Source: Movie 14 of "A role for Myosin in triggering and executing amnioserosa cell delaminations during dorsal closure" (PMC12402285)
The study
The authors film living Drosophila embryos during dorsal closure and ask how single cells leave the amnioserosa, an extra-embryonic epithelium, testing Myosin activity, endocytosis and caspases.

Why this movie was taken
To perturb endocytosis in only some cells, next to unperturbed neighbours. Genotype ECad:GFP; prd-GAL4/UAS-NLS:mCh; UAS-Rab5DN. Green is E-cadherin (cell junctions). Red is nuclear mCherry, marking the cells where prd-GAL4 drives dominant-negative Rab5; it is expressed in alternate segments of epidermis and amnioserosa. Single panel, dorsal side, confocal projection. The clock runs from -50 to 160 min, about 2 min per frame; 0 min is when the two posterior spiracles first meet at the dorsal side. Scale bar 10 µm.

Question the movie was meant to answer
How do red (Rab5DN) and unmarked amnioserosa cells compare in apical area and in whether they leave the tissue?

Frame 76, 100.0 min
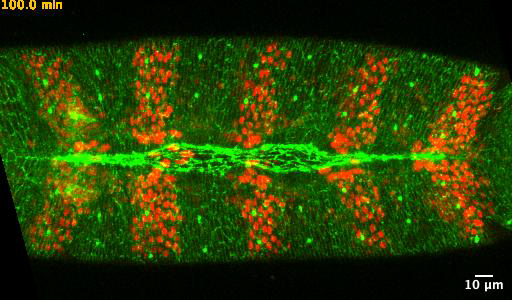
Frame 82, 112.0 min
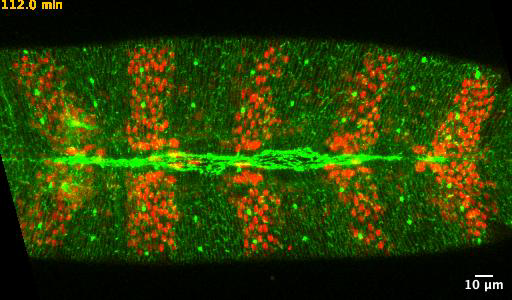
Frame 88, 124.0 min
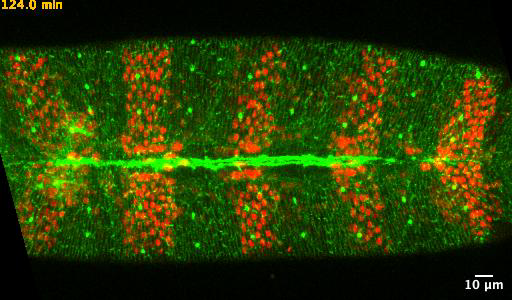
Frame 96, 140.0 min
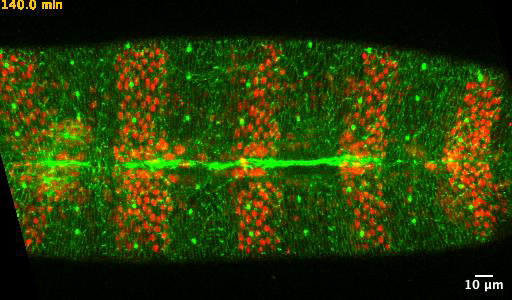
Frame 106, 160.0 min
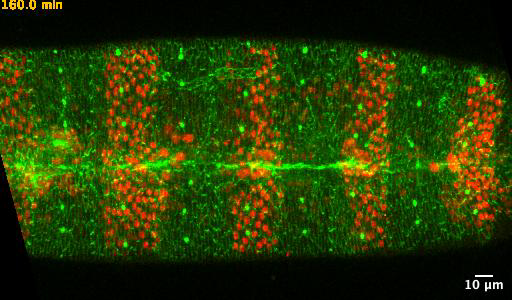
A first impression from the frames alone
The closed seam loses E-cadherin in unmarked intervals but keeps it where it crosses Rab5DN bands. The cord is similar along its length at 124 min. It then thins or breaks in several unmarked intervals while staying bright at the marked bands. The notes estimate a loss of more than half in the central unmarked intervals against about 10-35% in the bands, leaving roughly a twofold difference at 160 min. Rab5 is known to act in early endosomal uptake, so slower junction removal is a plausible inference. It would be a late phenotype beyond apical constriction: buried amnioserosa or the new epidermal seam failing to clear cadherin. The pattern is imperfect, because one unmarked interval keeps strong cord until late and the seam ends zipped earlier. The tissue responsible is unresolved.

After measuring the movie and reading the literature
Closed seam keeps E-cadherin where Rab5 is blocked
In one fly embryo whose back had just sealed, the line of adhesion protein along the central seam stayed brighter at all three measured stripes of Rab5-blocked cells than in the three gaps beside them, which one control embryo did not show; whether blocked Rab5 causes it is untested.

The decisive tests are missing: there is no second mosaic Rab5DN embryo, no z-stack and no single-tissue Rab5DN, so cause and tissue are untested.

When dorsal closure ends, the amnioserosa is buried, two epidermal sheets meet, and a bright E-cadherin cord fades. In this embryo's central seam it fades unevenly. By frame ~105, 3 of 3 Rab5DN bands carry more signal (841-1232) than 3 of 3 unmarked intervals (570-652). The bands keep 0.65-0.90 of their frame-88 signal, intervals 2 and 3 only 0.41-0.42. Interval 1 keeps 0.64, a tie with two bands, having started dimmer. At the posterior end the relation reverses: interval 4 keeps 0.99 and band 5 0.63, both near the floor. The claim is therefore limited to the central seam. There the bands also stay wider, 6.9-10.4 against 4.4-4.6 px.

Simple causes were tested. The central band sealed before its neighbours and the posterior band earlier still; the anterior central band could not be timed. Red nuclei carry no extra green. Starting signal does not follow the bands, though clipping could hide a difference.

The control with the same driver and no Rab5DN does not retain cadherin at bands; at matched age it keeps 0.45-0.54 there and 0.57-0.78 between them. But this opposite modulation is as large as the effect (log difference -0.34 to -0.43 against +0.42 to +0.44). With one embryo each, this either strengthens the contrast or shows that embryos vary this much anyway. The myosin-low mosaic shows no band peak but closes only partly; whole-amnioserosa Rab5DN tears.

Slower local junction removal is the leading reading (0.45). Rab5DN amnioserosa is known to remove junction material too slowly. Against it, a 2011 study found DE-cadherin levels unchanged by Rab5DN during closure, including in epidermal stripes. Larger Rab5DN cells buried shallowly under the seam could give the same picture: red nuclei lie on the retained cord, and a projection cannot separate layers.

The source paper, in its Rab5 text, Figs. 4 and 5 and supplement text, treats delamination, apical area and junctional Myosin; I found nothing on the sealed seam. Supplement images could not be shown. Six searches found no direct report. What would be new is the later stage only: persistence over the ~40 min after sealing. It is worth repeating in several embryos, not yet worth stating as a Rab5 effect.

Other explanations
1. Embryo-specific or chance fading that happens to match the bands: ~0.27. For: n = 1 and an equally large, opposite modulation in the control. Against: 3 of 3 central bands, peak phase on the bands.
2. Geometry, not clearance: larger Rab5DN amnioserosa cells (S6D, caption) bury more membrane or sit shallower or wider, so a projection sees more: ~0.2. For: bands stay wider; red nuclei lie on the cord. Against: no band excess in apparent signal at frame 88, though clipped.
3. Later local closure in bands: ~0.03. Refuted for the central and posterior bands; band 2 not timed.
4. Bleed-through, bleaching, display scaling: ~0.03. No nuclear green excess; scaling and clipping could change sizes, not phase.
5. Ordinary segment or driver pattern: ~0.02. The one control has the opposite sign.

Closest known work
Nearest: PMC3077405 (Mateus 2011, opened). Same reagent and tissue. Rab5DN delays amnioserosa constriction and membrane removal; DE-cadherin levels and its clearance from the leading edge stay normal, including engrailed epidermal stripes. It covers closure; in the parts I read, not the sealed seam later. What is left as new: persistence of cord at Rab5DN bands over ~40 min after closure.
PMC6291457 (2018, opened, passages): Rab5DN amnioserosa cannot remove junction material at the right rate. Same mechanism, earlier stage; those embryos do not finish closure.
PMC2763285 (2009, opened, passages): activated Rab5, not DN; prd stripes slow amnioserosa constriction, and DE-cadherin gathers in endosomes. No seam in the passages read.
PMC3208594 (2011, opened, passages): DE-cadherin endocytosis during closure; nothing seen on seam clearance.
Six searches gave no direct report; closed-access papers not reachable.

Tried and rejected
- Cubic-fit seam drifted off the line; replaced by a dynamic-programming ridge.
- Automatic closure time is unstable at band 2 and the anterior end.
- Cadherin raised across the whole Rab5DN epidermis: after closure, bands are 11-16% greener near the seam (10-18 px) against -6 to 0% in control; 6-8% against -3 to +2% at 20-40 px; far zone confounded by shading. Suggestive only.
- A claim for the whole seam: rejected, since interval 4 (0.99), band 5 (0.63) and interval 1 (0.64) do not fit by kept fraction.
- Pixel-level p values: points autocorrelated. The ring-shift null (no shift as good) is not used as significance.
- 'No pattern in control': rejected; the control has an opposite pattern.

